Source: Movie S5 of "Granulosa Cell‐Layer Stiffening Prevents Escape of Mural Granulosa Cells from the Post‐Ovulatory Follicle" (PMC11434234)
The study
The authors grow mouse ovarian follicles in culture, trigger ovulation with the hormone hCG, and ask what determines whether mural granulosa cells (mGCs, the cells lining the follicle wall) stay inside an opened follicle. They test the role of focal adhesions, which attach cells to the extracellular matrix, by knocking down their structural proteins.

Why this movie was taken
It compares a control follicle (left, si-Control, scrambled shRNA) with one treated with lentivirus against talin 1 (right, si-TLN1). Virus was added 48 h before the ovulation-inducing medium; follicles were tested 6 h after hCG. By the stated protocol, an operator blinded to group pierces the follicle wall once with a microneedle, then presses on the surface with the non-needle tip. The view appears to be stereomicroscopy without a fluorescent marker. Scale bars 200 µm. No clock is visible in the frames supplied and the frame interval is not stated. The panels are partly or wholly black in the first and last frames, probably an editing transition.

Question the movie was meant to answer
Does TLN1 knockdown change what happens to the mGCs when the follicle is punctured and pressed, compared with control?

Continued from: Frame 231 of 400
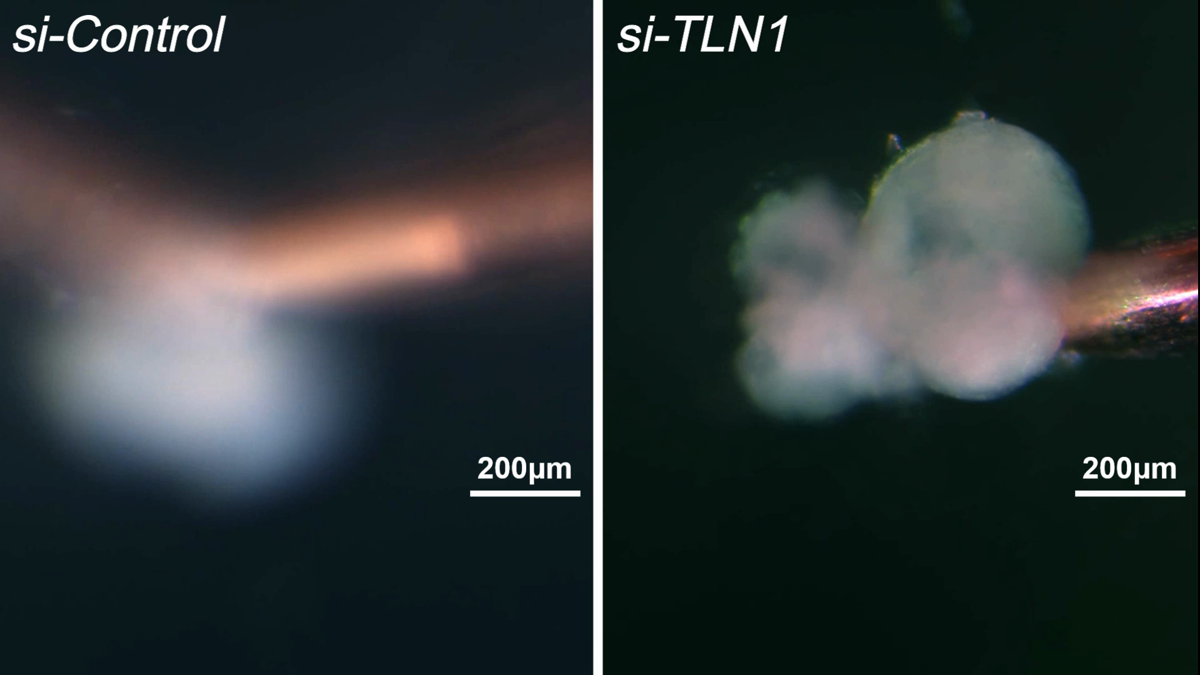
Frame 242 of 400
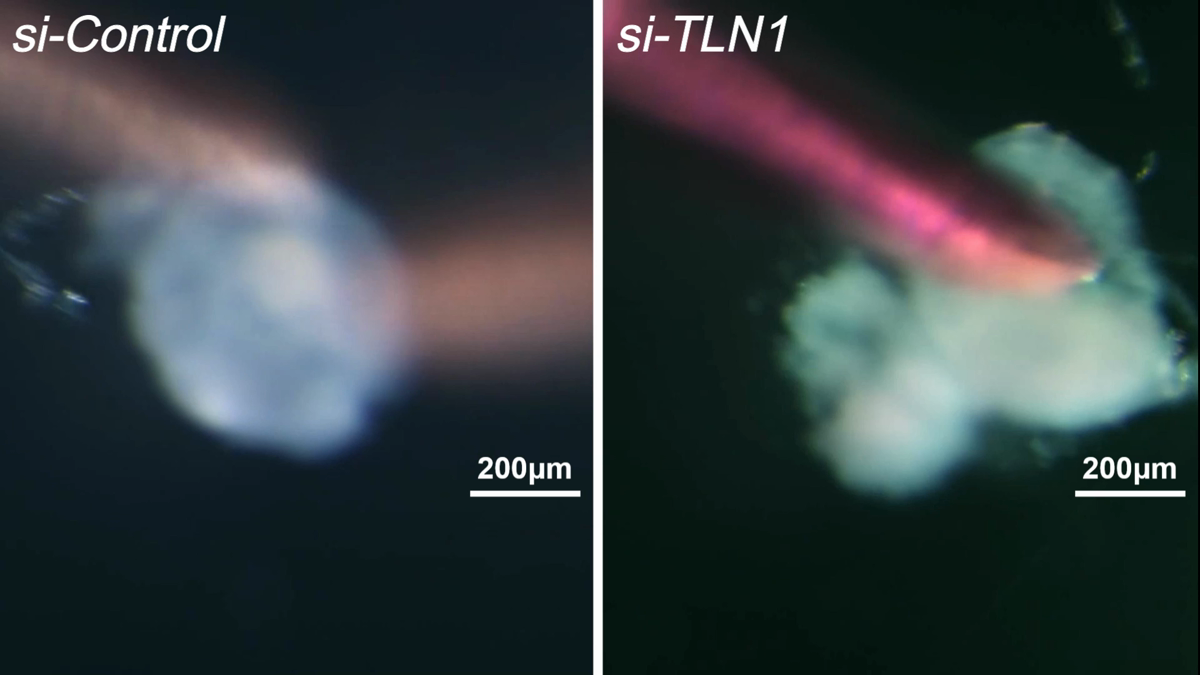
The talin-depleted follicle is flattened by a second press, and its opaque contents spread sideways. As the tool comes down across the translucent half, the part beyond the tool is left as a thin, rough-edged crescent, and the opaque lower half, about 280 µm wide before, widens to nearly 480 µm. The same kind of crescent appeared when the first press began, before much had escaped, so it probably marks where the tool divides and compresses the follicle and does not by itself show mGCs sliding off the wall. The released lobes swing along still attached and stay about 430 µm tall, so no clear new escape shows there yet. The holder has gone, and the strands at its former site could be torn theca or debris.

The control, briefly free of the tools, is still a rounded body about 500 µm across with its pale patch inside. Only a faint small lobe shows beside it, so handling has not emptied it, and its near disappearance earlier was displacement and defocus.

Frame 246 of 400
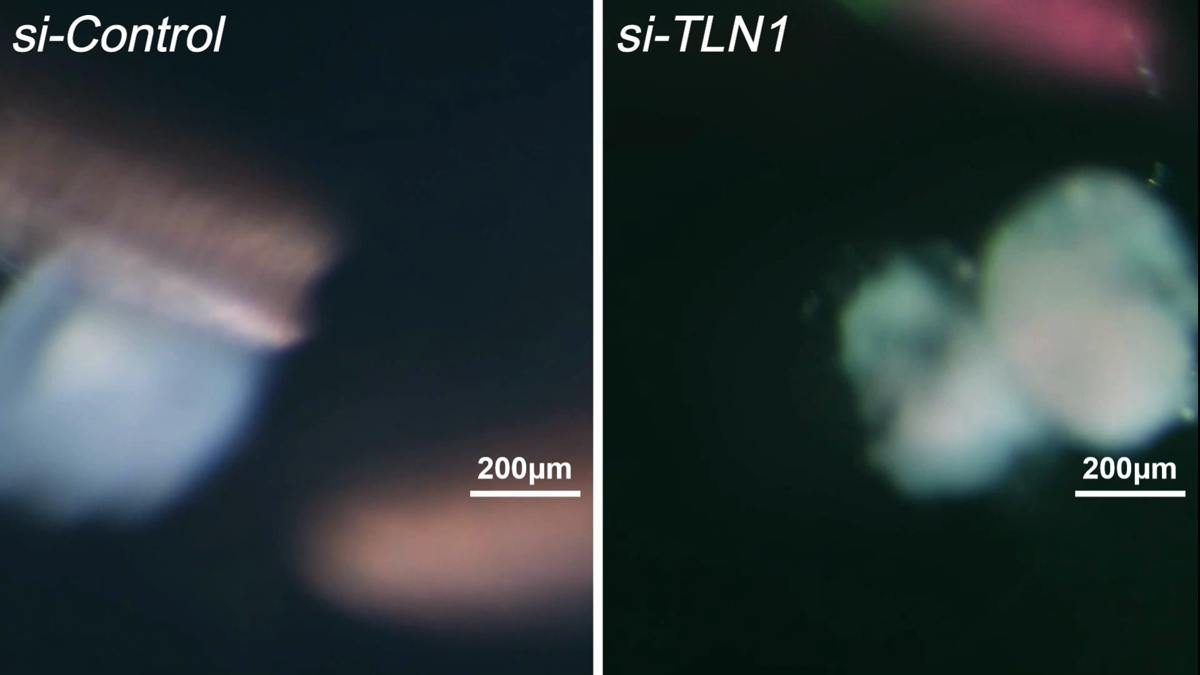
The talin-depleted follicle springs back when the second press lifts, so its wall is still elastic even though a large mass of its mGCs is outside. The flattened body rounds up to roughly 380 by 510 µm, and the opaque half narrows from nearly 480 to about 330 µm, so the sideways spread under the tool was largely reversible flattening. The remaining basal lamina and theca probably supply the recoil. A mottled, translucent half persists beside the opaque one, which fits a thinned mGC layer, though an antrum could look similar. The escaped lobes stay about 430 µm tall and attached, so this press adds no clear release, and none of it goes back in.

The control, briefly uncovered, is still round, with its pale patch inside and a compact lobe of only about 130 by 210 µm, confirming limited release. The tool then presses and pushes it partly out of view; the patch stays inside, but the lobe is lost from sight, so this press's effect can't be judged yet.

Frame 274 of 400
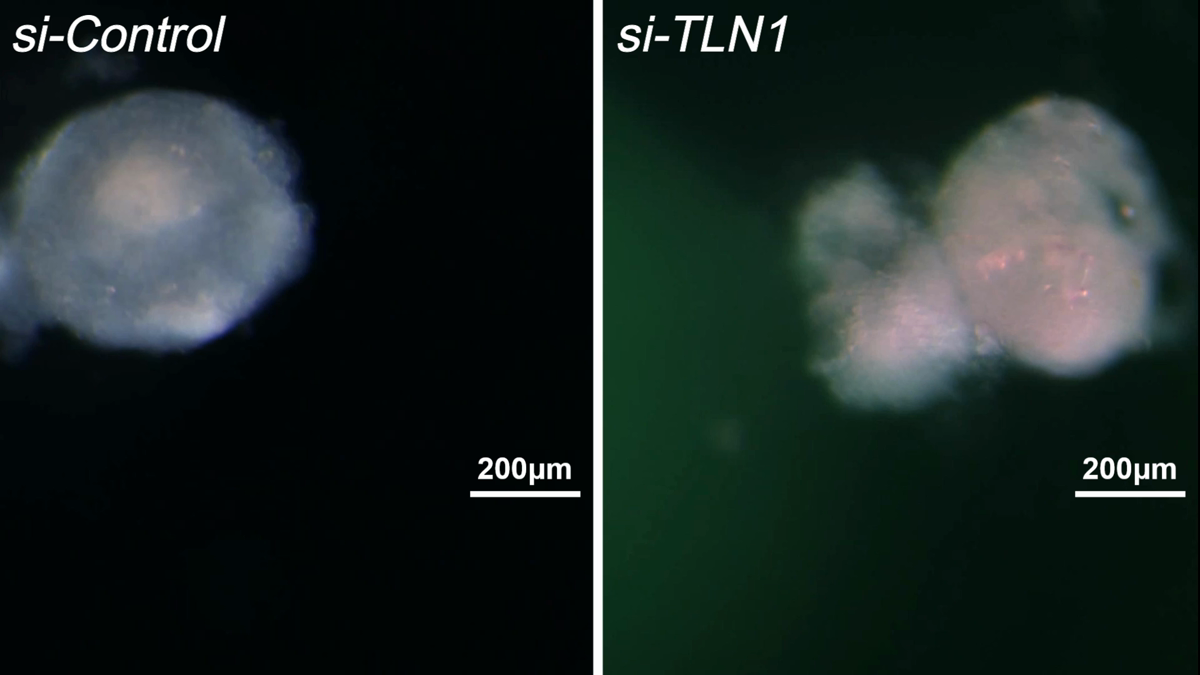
With the tools withdrawn, both follicles settle into stable end states, and talin-depleted mGCs remain outside in the larger mass. The control rounds up to about 470 by 530 µm after its last press, so its wall also recoils elastically. Its pale patch, about 175 µm across, is still central, a size that fits a cumulus-oocyte complex. The lobe lost from sight earlier reappears on the far side, about 250 µm tall but cut off by the image edge; that press may have added some release, but it did not empty the follicle. Small clear beads on the control's rim could be loosened cells or theca.

The si-TLN1 follicle stays about 400 by 510 µm, with its lobes, about 450 µm tall, attached and granular in sharper focus. They neither retract nor disperse, again consistent with anchorage failing before cell-cell adhesion. A dark gap of roughly 40 µm in its translucent half, opposite the released cells, may be a tear or needle site in thinned wall. The duller look of both follicles comes from changed lighting.

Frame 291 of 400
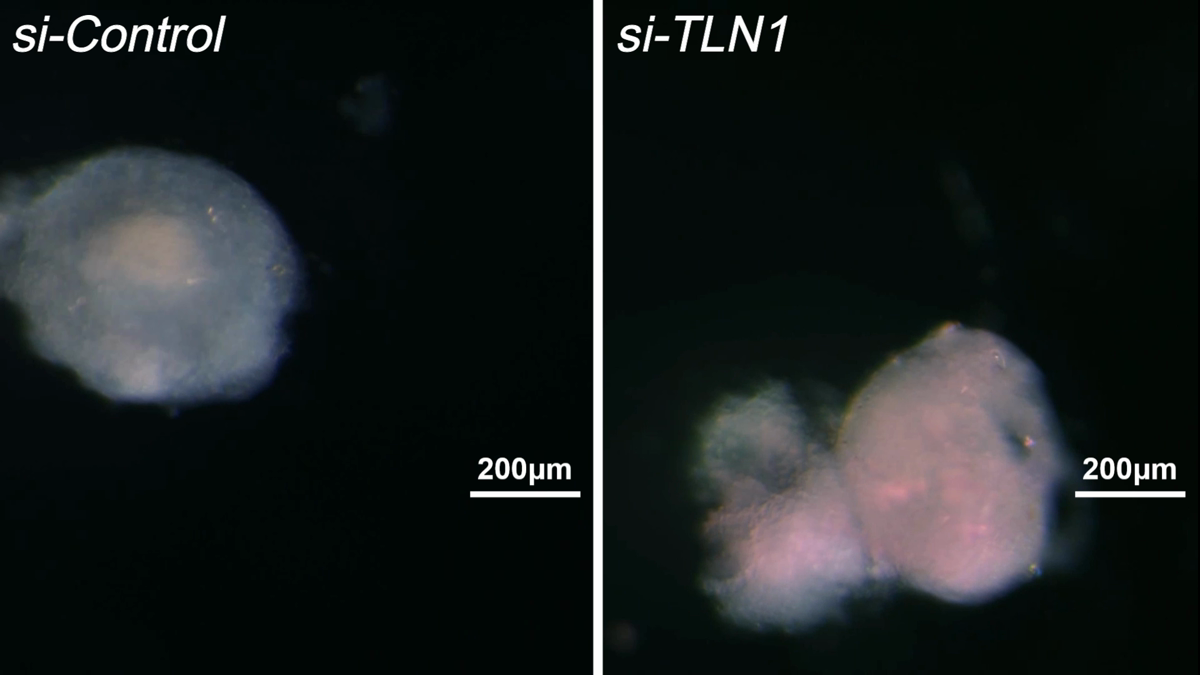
Both follicles are now moved about without a clear change in cell release, so the difference set by the earlier presses persists. The control is swept partly out of view, returns tilted and only about 410 µm wide, then settles again as a rounded body of roughly 460 by 530 µm. Its pale patch stays inside, and the lobe is again attached at its edge, though cropped. The lobe therefore appears tethered, and the brief narrowing was probably tilt or elastic squeezing.

The si-TLN1 follicle and its escaped mGCs shift by some 450 µm, keeping their lobes about 455 µm tall. Most of this happens in one step and a separate loose speck travels with them, so the dish or field probably moved and the cells were scarcely loaded; it does not test how well they are bound together. The small dark gap persists, supporting a real wall defect, although a bright speck sits in it. The division into translucent and opaque halves has largely faded after a change of view, so I gave the thinned-mGC reading too much weight; focus or orientation probably contributed.

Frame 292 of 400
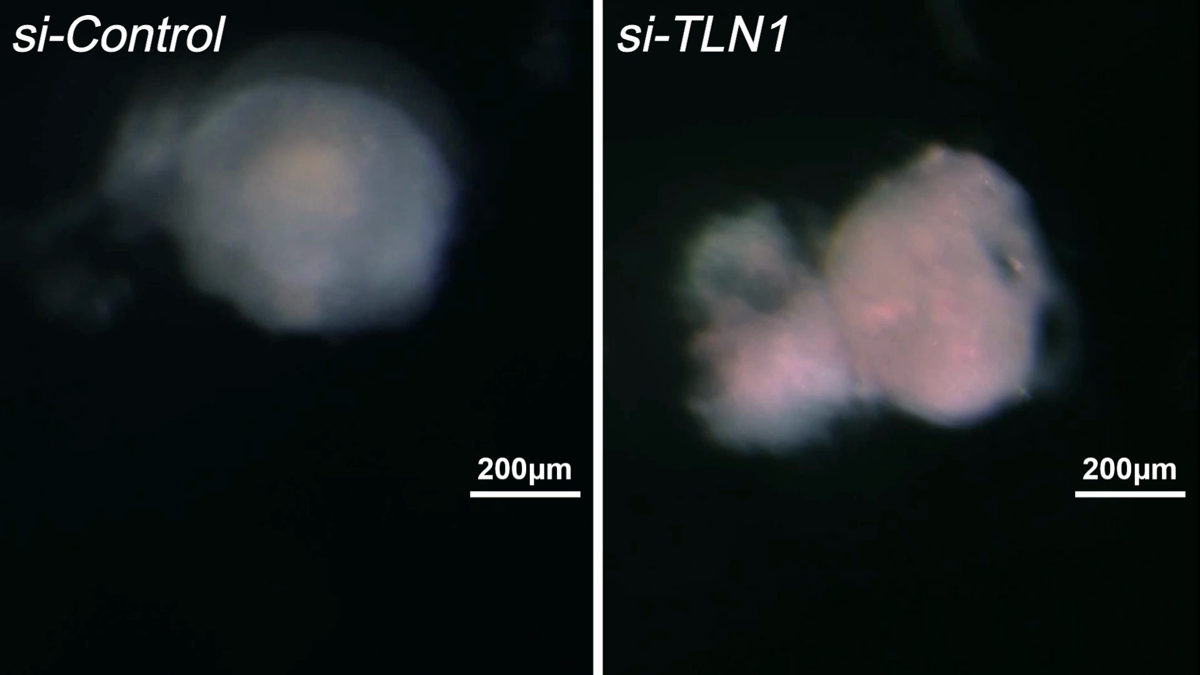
The released cells stay where the earlier presses left them, with no new escape or return. The control's lobe, now clear of the image edge, is a compact mass of roughly 160 by 195 µm still attached to a rounded follicle about 500 µm wide, with its pale patch inside. A faint strand runs from beside it to a separate hazy clump. This could be shed mGCs, theca or debris, so control release may be slightly larger than the lobe alone.

The talin-depleted follicle keeps its size, its dark gap and its attached lobes, about 445 µm tall, so the difference between the follicles holds with no tool in view.

Each follicle shifts by about 320 µm in one step, so the dish or field of view probably moved again. Such carriage puts little load on cell-cell junctions. The lobes' lasting cohesion, with no tool supporting them, is better support for cells that still hold to one another.

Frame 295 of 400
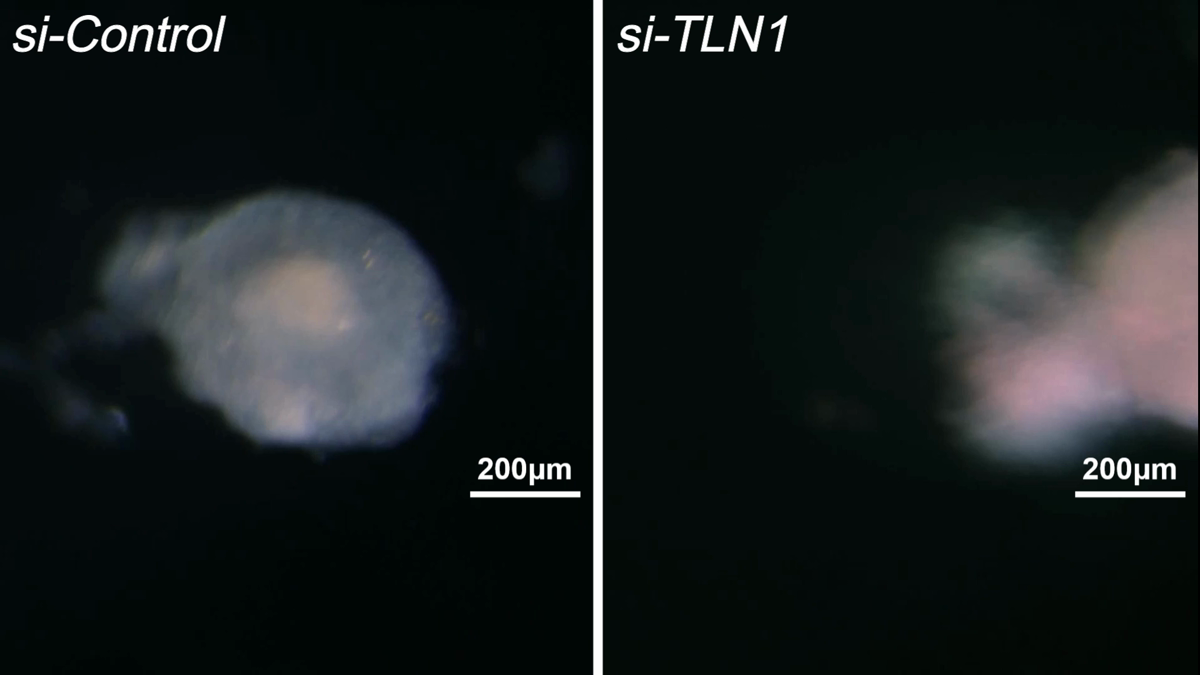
The released mGCs hold their position in both groups, with no new escape or return as each follicle drifts across the view. Sharper focus makes the control's retention clearer: its body stays rounded at about 470 by 510 µm, and the pale patch, now roughly 150 by 195 µm, sits within a darker surround inside a granular rim. That fits a cumulus-oocyte complex in an antrum lined by retained mGCs, though a fold or thickness difference could look similar. The lobe is still compact, about 185 by 215 µm, and the neighbouring strand now reads as a looping thread with a small clump, possibly shed mGCs, theca or debris.

The talin-depleted follicle slides mostly out of view, so its wall defect can't be followed. Its two escaped lobes remain attached, and their finely granular surface, seen before focus was lost, fits packed cells rather than a smooth membrane. A faint speck nearby is too small and of unknown origin to count as dispersal.

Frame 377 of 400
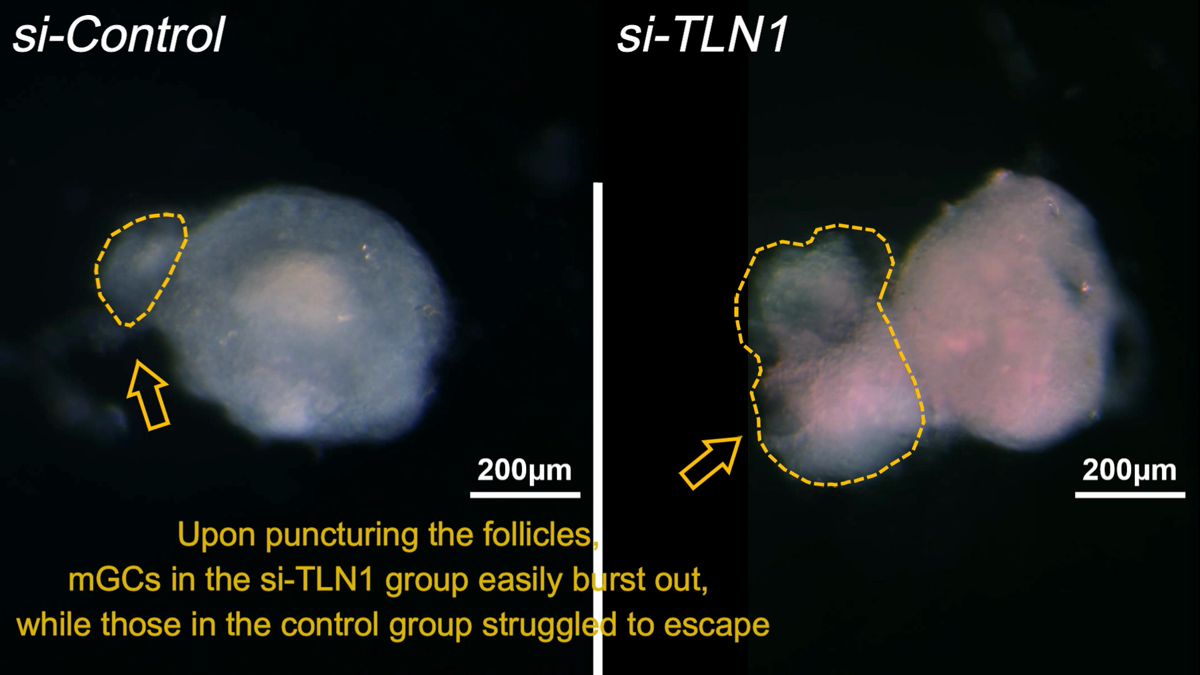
Talin-depleted mGCs finish as the larger escaped mass, while the control keeps most of its cells. Within the authors' outlines, the si-TLN1 release spans about 340 by 470 µm, against 165 by 200 µm for the control, or about five and a half times the projected area. Under the tools the ratio was threefold. Since then the si-TLN1 outline has grown by about a third as the tool uncovered more of the mass, but the control's has also shrunk by nearly a third. No control cells were seen going back in, so its lobe is probably turned or partly overlapped by the follicle, and the true difference may lie between three- and fivefold. The control's central pale patch remains in place.

The si-TLN1 follicle has returned to view still about 390 by 505 µm, so the wall holds shape despite losing cells. Its dark gap persists, and beside it a thin, translucent loop stands off the edge, possibly lifted basal lamina or theca, or simply attached debris.

The closing picture is held still, so it shows the endpoint and not lasting stability. The comparison supports talin-dependent anchorage resisting expulsion. The caption says cells burst out upon puncturing, but here escape began with pressing, and one pair with unmeasured force, hole size and knockdown cannot establish the mechanism alone.

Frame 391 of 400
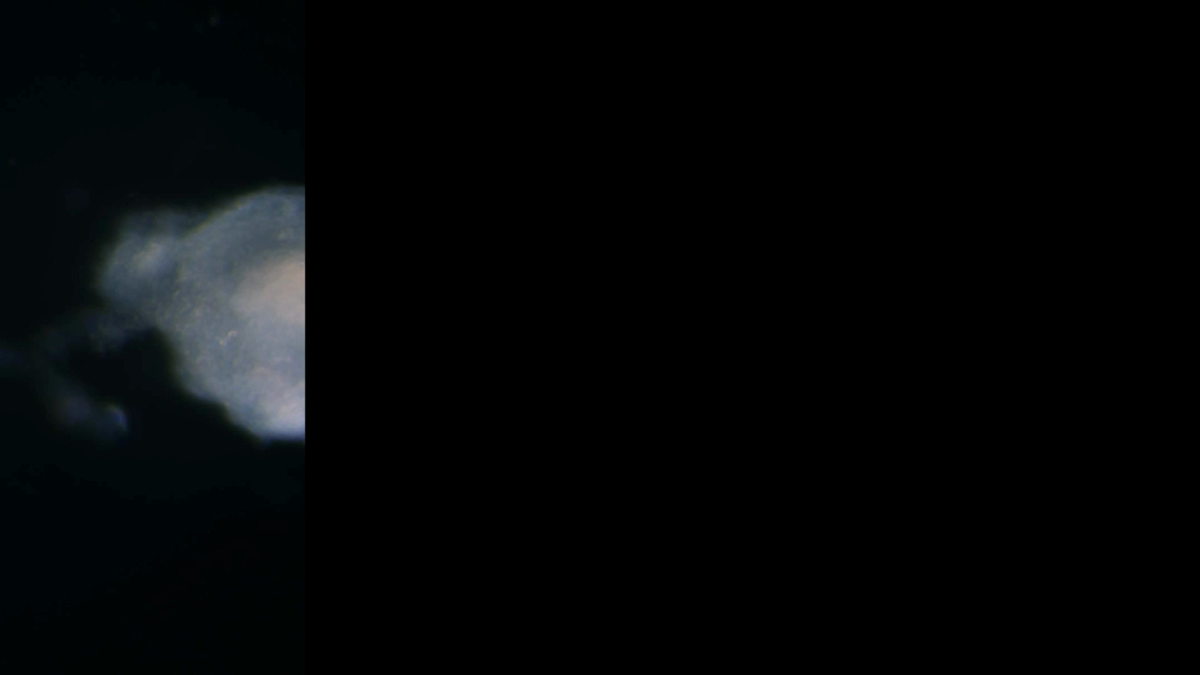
Neither follicle visibly changes before the closing wipe hides them, so these frames add no escape, return or wall collapse. The talin-depleted follicle is covered first, with its rounded wall and dark gap unchanged in the part still exposed. The control's pale patch and granular rim also hold their form until covered. The picture was already still, so this says nothing about longer-term stability.

With the outline gone, the control's escaped lobe shows as a compact mass of about 170 by 185 µm continuous with the wall, consistent with limited release of mGCs that stay stuck together. The thin strand and its small clump appear to reach the base of this lobe. If they are shed mGCs and not theca or debris, the outlined area slightly undercounts control release, which is another reason to read the endpoint ratio as an upper estimate. They are too sparse to reverse the difference between this pair.

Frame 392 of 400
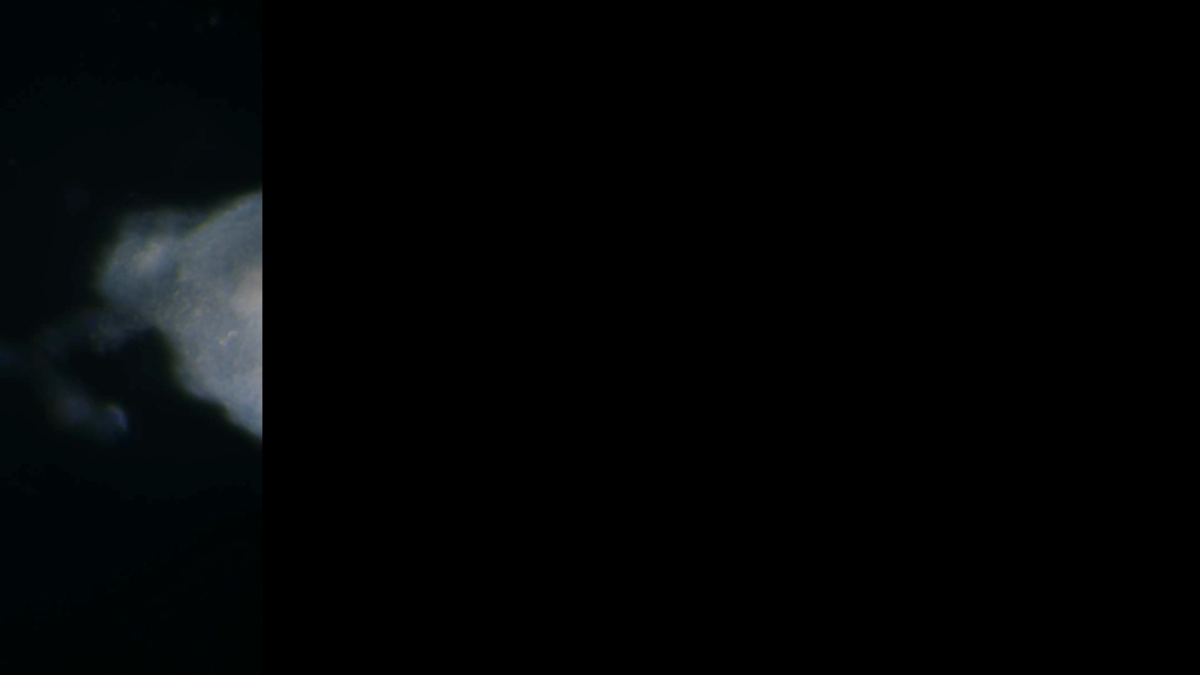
The control follicle does not change over this interval; the closing wipe only covers more of it, including most of its pale patch. The part still exposed keeps the same granular wall, and the released lobe of mGCs stays compact and continuous with it, with the thin strand and small clump in the same place. Because the picture was already held still, this adds no evidence about how firmly the remaining mGCs are anchored or whether release would have continued.

The talin-depleted follicle is fully hidden, so the comparison rests on the earlier endpoint: a larger, cohesive escape after knockdown and a limited one in the control. That pattern still fits talin-dependent attachment to the matrix resisting expulsion, within the limits of a single pair and unmeasured force and hole size.

